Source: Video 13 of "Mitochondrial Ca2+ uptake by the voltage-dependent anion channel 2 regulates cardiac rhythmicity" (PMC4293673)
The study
The authors use zebrafish embryos lacking the heart calcium exchanger NCX1h, which moves calcium out of heart muscle cells, to study how calcium handling affects the heartbeat. They test chemicals and genes, including VDAC2, a channel in the outer mitochondrial membrane.

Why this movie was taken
It tests the effect of switching on VDAC2 in the heart when NCX1h is reduced. The embryo is 2 days post fertilization (dpf), carries the myl7:VDAC2 transgene (heart VDAC2 expression inducible by the chemical tebufenozide, TBF), and was injected with a morpholino that knocks down NCX1h. The caption indicates that this embryo received TBF; the companion Video 12 shows the same transgenic line with the morpholino, with no TBF mentioned. Single panel, apparently transmitted light with no fluorescent marker. There are no labels, clock or scale bar; the frame interval for this movie is not stated. The heart is the intended subject, but its position is not marked.

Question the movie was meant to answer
Does the heart of this embryo move, and if so, what are the pattern, regularity and coordination of that movement over time?

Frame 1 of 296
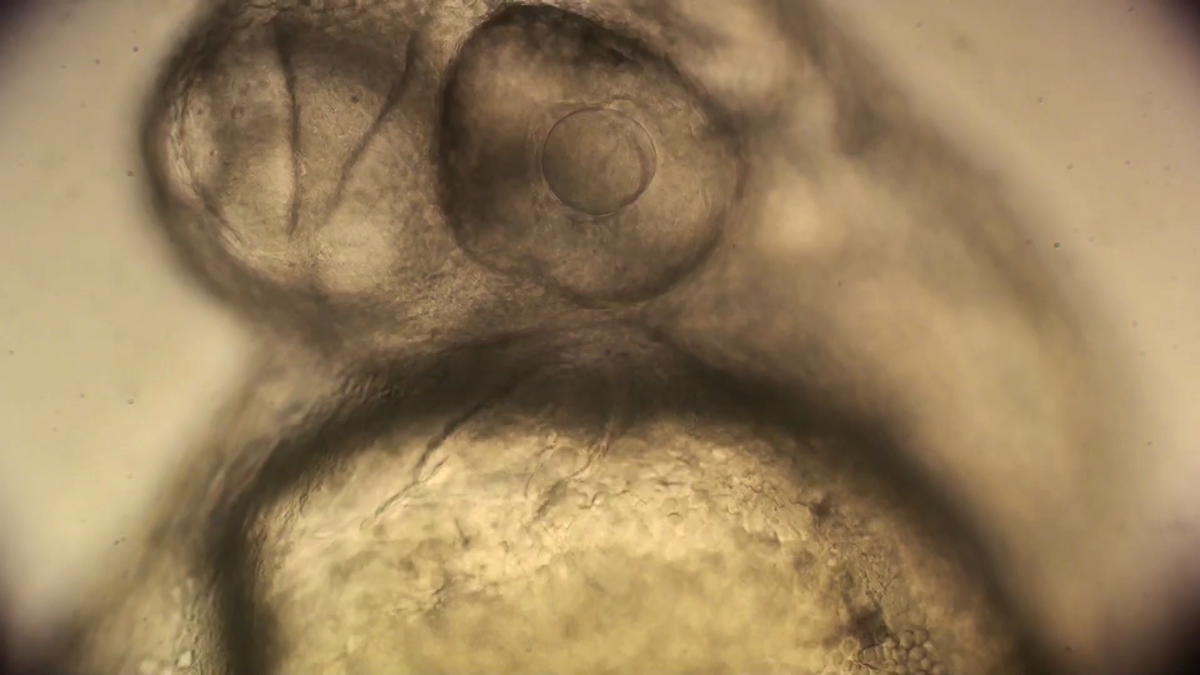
In this 2 dpf zebrafish embryo, the subject is a young heart, a tube of atrium and ventricle lying beneath the head against the front of the yolk. Normally, each beat begins when an electrical wave crosses the atrium and then the ventricle, letting calcium into the muscle cells so that their myofilaments shorten. The cells must then clear that calcium to relax, partly by pumping it back into the sarcoplasmic reticulum and partly by exporting it through NCX1h. In other work, hearts lacking NCX1h become calcium-overloaded and twitch in uncoordinated, fibrillation-like patches. Here the morpholino reduces NCX1h while TBF should switch on VDAC2 in the heart muscle. The experiment asks whether a larger route for calcium into mitochondria can stand in for the lost export and restore coordinated beats.

The embryo has a well-formed head, with an eye and round lens above the granular yolk. Its tissues are clear enough to look through, with little pigment. The heart probably lies in the shadowed cleft between head and yolk, but I cannot separate its chambers. The fine lines over the front of the yolk could be heart wall, vessels or surface folds. One still frame cannot show whether the heart is contracting, so rhythm and coordination remain open.

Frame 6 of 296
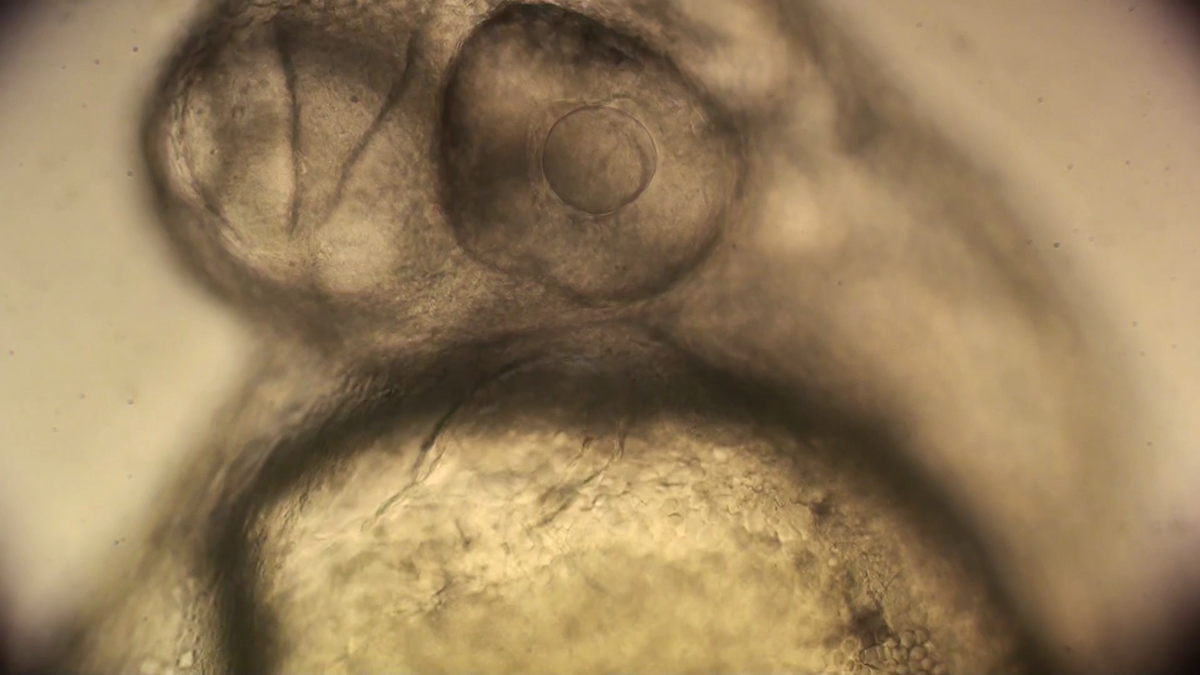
The heart is moving. Over these few frames the fine lines crossing the front of the yolk change shape, while the eye, lens and yolk granules beside them stay put, so this is local muscle motion rather than the embryo shifting. That makes the lines most likely heart wall, settling much of my earlier uncertainty, although I cannot yet name the chamber.

The line nearer the snout is long and smooth at first. It then bows outward and steepens where it emerges from the shadowed cleft, and a curved edge appears above it. The shorter line opposite seems to shift the other way. If these are two sides of one chamber, it is probably widening as its muscle relaxes and blood enters, which would require calcium to fall in those cells. Passive stretching by a neighbouring chamber could look similar.

The wall shifts as a continuous stretch rather than in visibly separate twitching patches. This is only part of a possible cycle, so regular beating and rescue remain unproven.

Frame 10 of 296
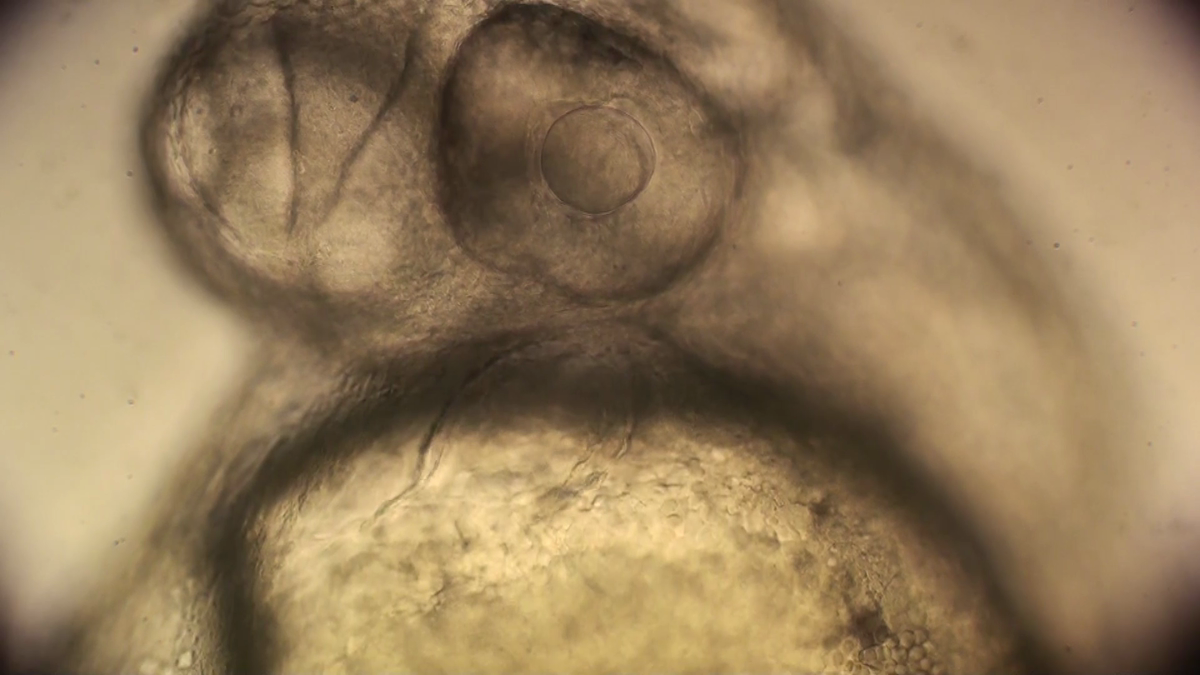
The chamber goes on relaxing and filling, now more gradually, and reaches its fullest shape around frame 9. The wall nearer the snout bows a little further outward and becomes easier to follow into the shadowed cleft. The opposite wall straightens and shifts slightly away from it, and can also be traced up toward the head. Together they now look like two sides of one rounded chamber, which supports the earlier widening idea, though some of the sharper outline could come from the wall moving into focus.

Its place on the front of the yolk, where venous blood normally enters the heart, makes the atrium a reasonable guess. A slow, one-way expansion fits muscle that has lowered its calcium enough to let go, so returning blood can stretch it. The frames cannot show whether mitochondria took up that calcium.

In the last frame the yolk end of the near wall takes a small step inward while the rest stays bowed, which may be a contraction starting there. Neither wall twitches in visible patches. Repeated contractions are still needed to judge rhythm and rescue.

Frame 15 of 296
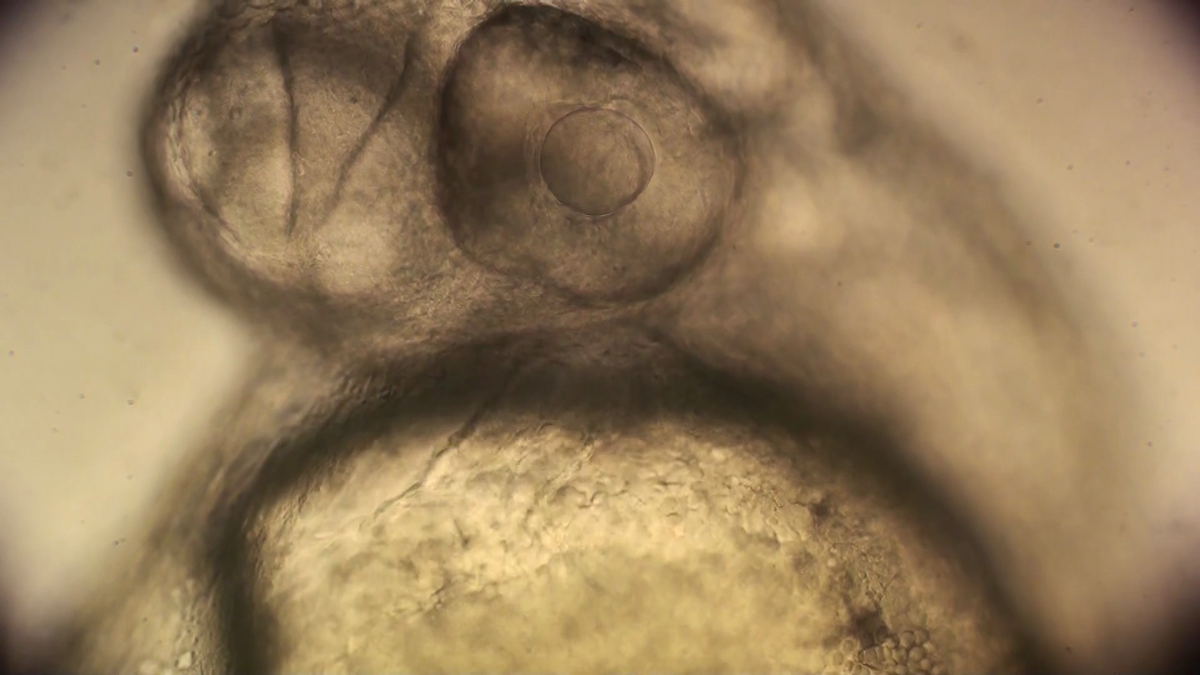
The chamber has switched from filling to contracting, and the contraction travels. The wall nearer the snout moves inward first at its yolk end, and its stretch in the cleft follows about three frames later, until the whole wall lies as a straighter, slanting line. The opposite wall begins to fade, then reappears fainter and closer in, so the two sides approach each other while the eye and yolk stay still.

An electrical wave has probably just spread through this chamber from its venous end, raising calcium so the myofilaments shorten and push blood onward. In zebrafish embryos the beat normally starts at the inflow and continues into the atrium (PMC3473062). The opposite wall follows one to two frames later, which fits the wave's travel, although its fading makes that timing less sure. By the last frames the yolk end is already easing outward while the cleft end finishes shortening.

The visible wall moves inward as one ordered sheet without patchy twitching, unlike the fibrillation known from hearts lacking NCX1h. That fits restored calcium handling, but one filling and one contraction do not establish a rhythm, nor show that VDAC2 is responsible.

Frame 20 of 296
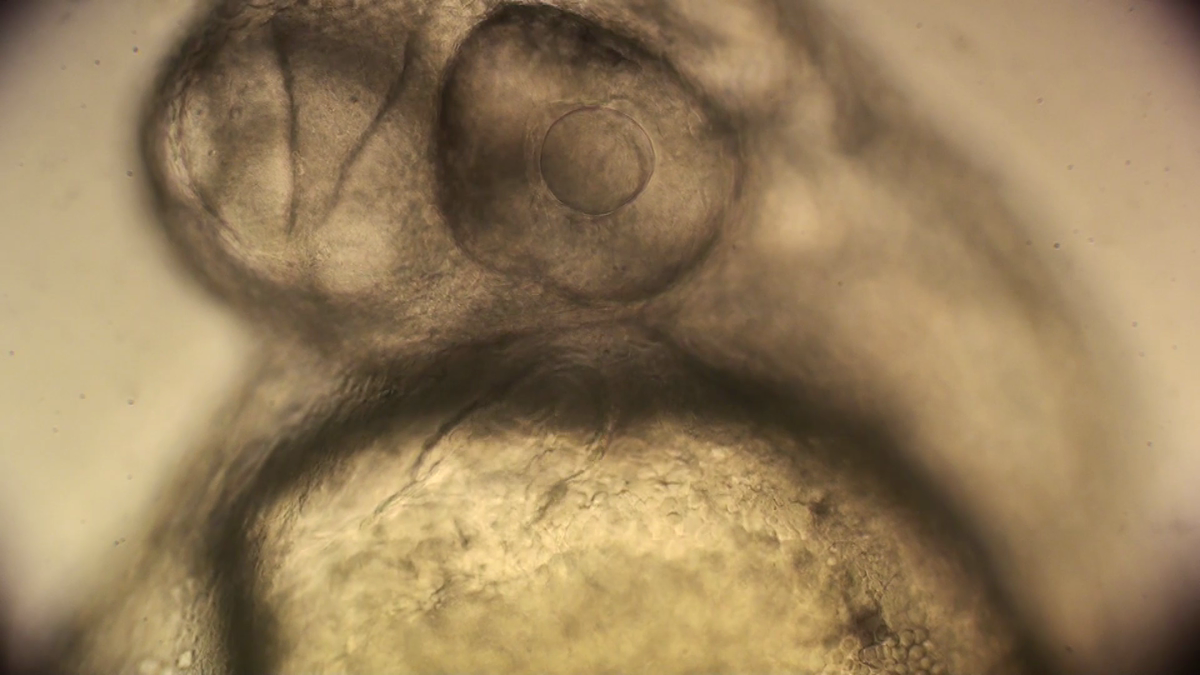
The chamber finishes its contraction and begins relaxing again, in the same order in which it contracted. The yolk end of the wall nearer the snout eases outward throughout these frames, while its cleft end is still drawn in and only later begins to let go. Cells that shortened first are therefore probably the first to clear their calcium. The opposite wall, which had faded, can be traced again, and a rounded outline emerges between the two walls within the cleft. The near wall has not yet regained its full outward bow, so this is early filling.

A similar curved edge appeared when the earlier filling began, so this is the first hint of a repeating cycle. Relaxing again so soon would require the muscle cells to clear their calcium, mostly into the sarcoplasmic reticulum and perhaps partly into mitochondria through VDAC2; the movie cannot separate these routes. The new outline is more likely the head-end roof of this same chamber, since it returns as the walls relax, but it could be the neighbouring chamber or the junction between the two, so coordination between chambers remains untested.

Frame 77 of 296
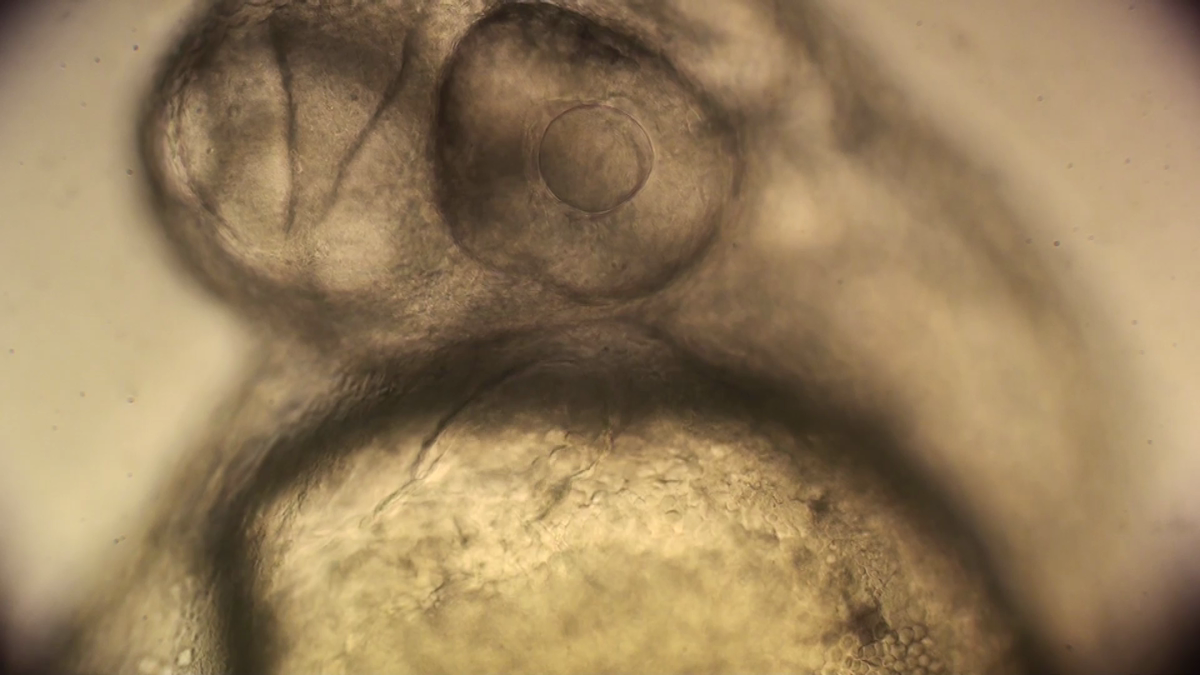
The heart now repeats its cycle in an even beat. Three further contractions begin since the last note, near frames 29, 46 and 65, each about 18 frames after the one before. The wall's travel is undiminished, so the muscle cells probably clear enough calcium between beats to relax each time.

Within each beat, the steep bend starts at the wall's yolk end and climbs toward the head, reaching the cleft about three frames later, before the whole wall straightens. Contraction thus probably starts at the venous end and spreads onward, as from a normal pacemaker. The two walls and the rounded edge joining them in the cleft widen and shrink together, so they most likely belong to one chamber, probably the atrium.

The wall still shows no independent twitching patches, which fits VDAC2 restoring coordination, but cause requires the companion embryo without TBF. The ventricle's response remains unresolved.

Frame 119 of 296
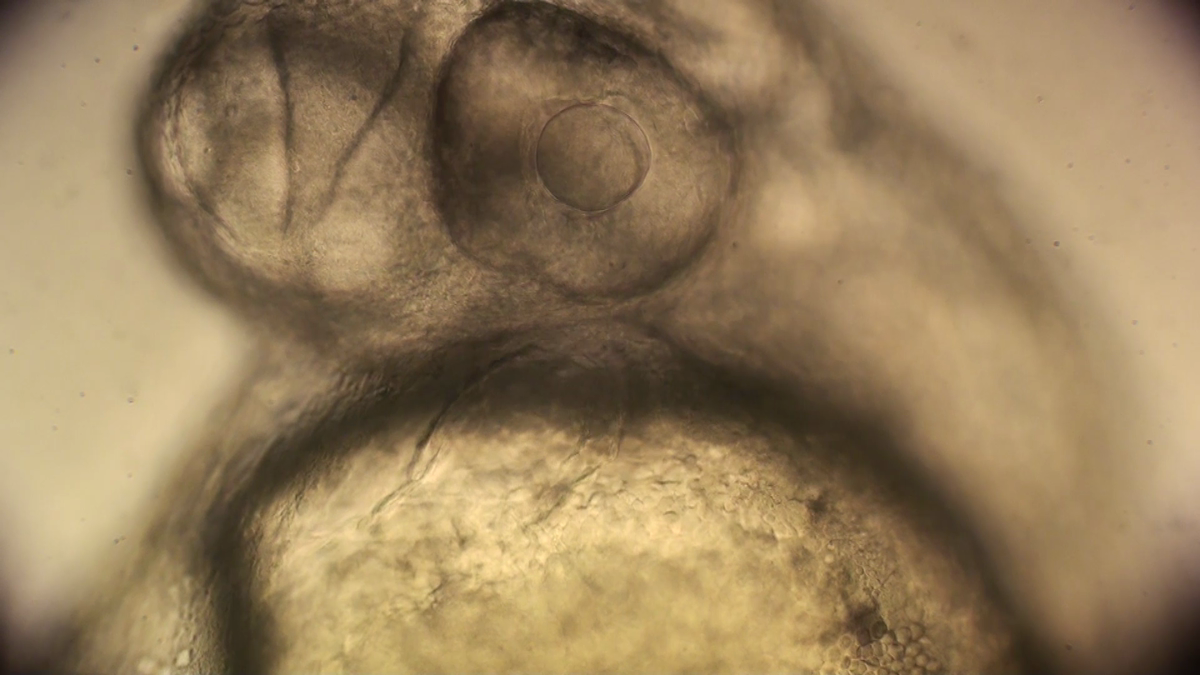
The heart keeps beating in a steady rhythm. Two further contractions, near frames 84 and 103, come about 19 frames apart, very close to the earlier spacing, and the wall nearer the snout ends the interval nearly full again.

The stroke is asymmetric: the bowed wall sweeps inward within about five frames, lies briefly as a straight slant, then eases outward over most of the remaining cycle. The slant is a handover rather than a true pause, because the yolk end is already moving outward while the cleft end is still drawn in. This fits rapid calcium release driving contraction, followed by slower calcium clearance and refilling. The rounded edge in the cleft returns just after the slant and grows with the bow, as the roof of the same chamber would.

The wall still moves without patchy twitching, and calcium overload does not visibly hold it contracted. VDAC2 probably helps by passing calcium through the outer mitochondrial membrane toward the inner-membrane uptake machinery, but this movie cannot show that uptake, and ventricular coordination remains unresolved.

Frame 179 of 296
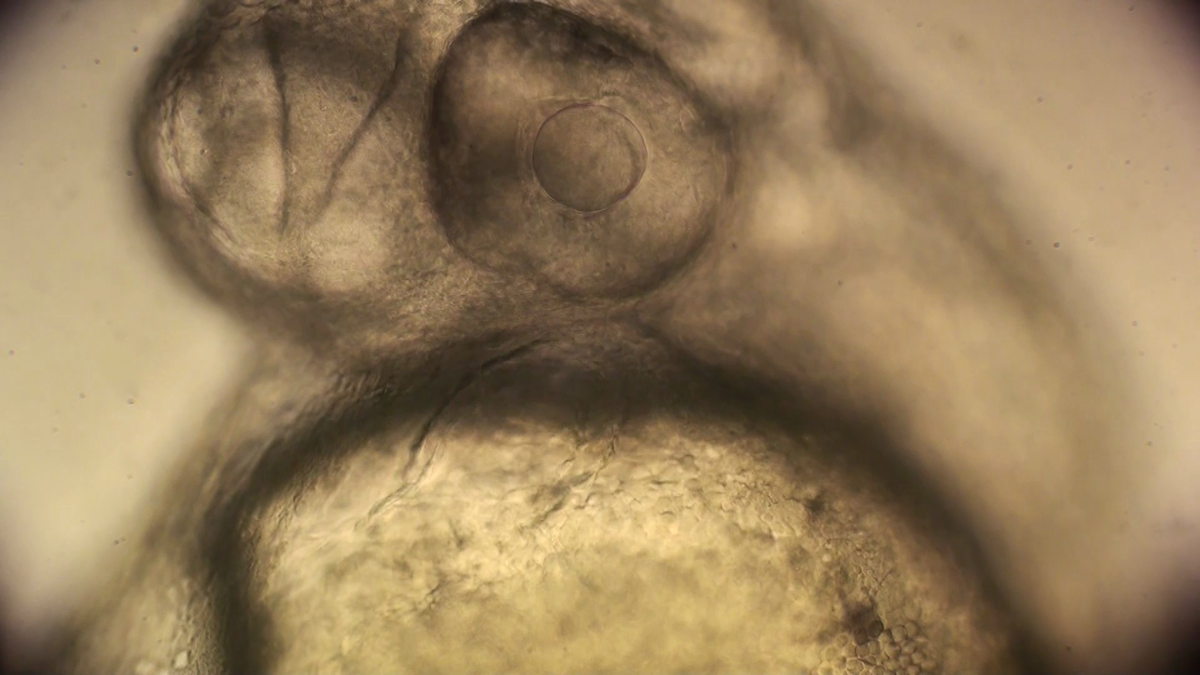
The heart keeps its order and strength, but its beat has lengthened a little. Three contractions begin in this interval, near frames 122, 141 and 162, and the spacing reaches about 20 frames, compared with 18 at the start. The bow is as full as before, and each contraction still narrows the chamber by roughly a third, so calcium is probably not building up enough to hold the muscle partly contracted. The pacemaker may simply be firing slightly less often.

These beats strengthen the idea of a travelling contraction. The wall steepens first at its yolk end, the steep stretch climbs into the cleft over about three to four frames, and only afterward does the whole wall lie as a straight slant. A wave passing through electrically coupled cells from the venous end would produce this order, whereas fibrillating patches would not. A rounded edge then appears in the cleft as the wall begins to bow again, most likely the roof of the refilling atrium. The beat therefore looks coordinated in this chamber, but ventricular coupling and VDAC2's role remain unproven.

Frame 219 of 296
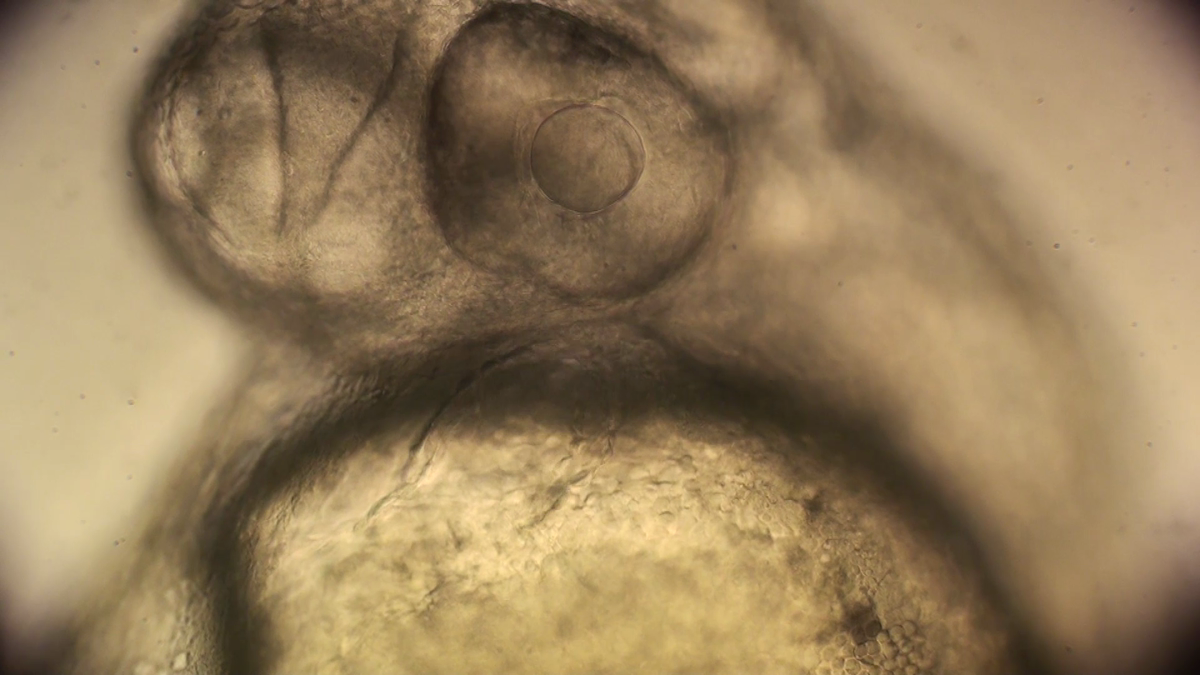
The heart keeps its coordinated beat, with contraction and relaxation both travelling from the venous end, while the time between beats goes on creeping up. Two contractions begin here, near frames 182 and 202, about 20 frames apart, and the chamber is still filling toward the next beat more than 17 frames after the second.

The yolk end steepens and moves inward first, the bend climbs into the cleft within about four frames, and the wall becomes a straight slant. Its yolk end then eases outward while the cleft end lags by several frames, and the full bow returns last. The first cells to contract are therefore probably already clearing calcium as later ones finish shortening. Fading in the cleft makes the lag approximate.

Overloaded cells firing independently would probably lose this order. The wall's undiminished travel again suggests sustained calcium clearance, consistent with VDAC2 rescue, though ventricular coupling and cause remain untested.

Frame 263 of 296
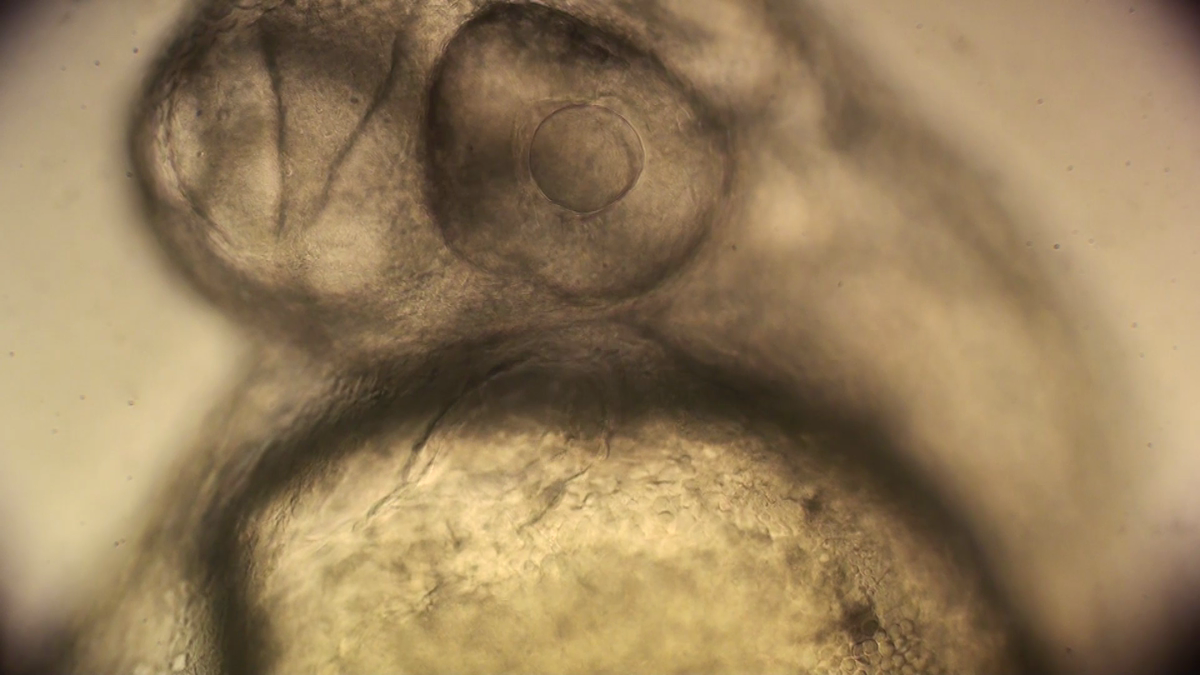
The heart keeps beating in a coordinated way, but it has clearly slowed. Contractions begin near frames 224 and 247, about 24 frames apart, compared with 18 at the start and 20 midway. By the last frame the chamber is refilling again, well short of its next contraction.

The added time lies mainly in relaxation and filling: the near wall sits at its full outward bow for longer, while the time it spends fully drawn in hardly changes. A change in frame timing alone would have stretched both, so slower pacemaker firing is more likely. Cooling slows the embryonic zebrafish heart (PMC2291041), and weak NCX1h could also affect the pacemaker; the movie cannot separate these.

The contraction keeps its order: the yolk end steepens, the bend climbs into the cleft within about four frames, the wall straightens, and the bow returns with full travel. Impulses therefore probably still spread through coupled muscle, and calcium clearance still permits relaxation. This fits VDAC2 rescuing coordination without restoring perfectly even pacing; ventricular coupling remains unresolved.

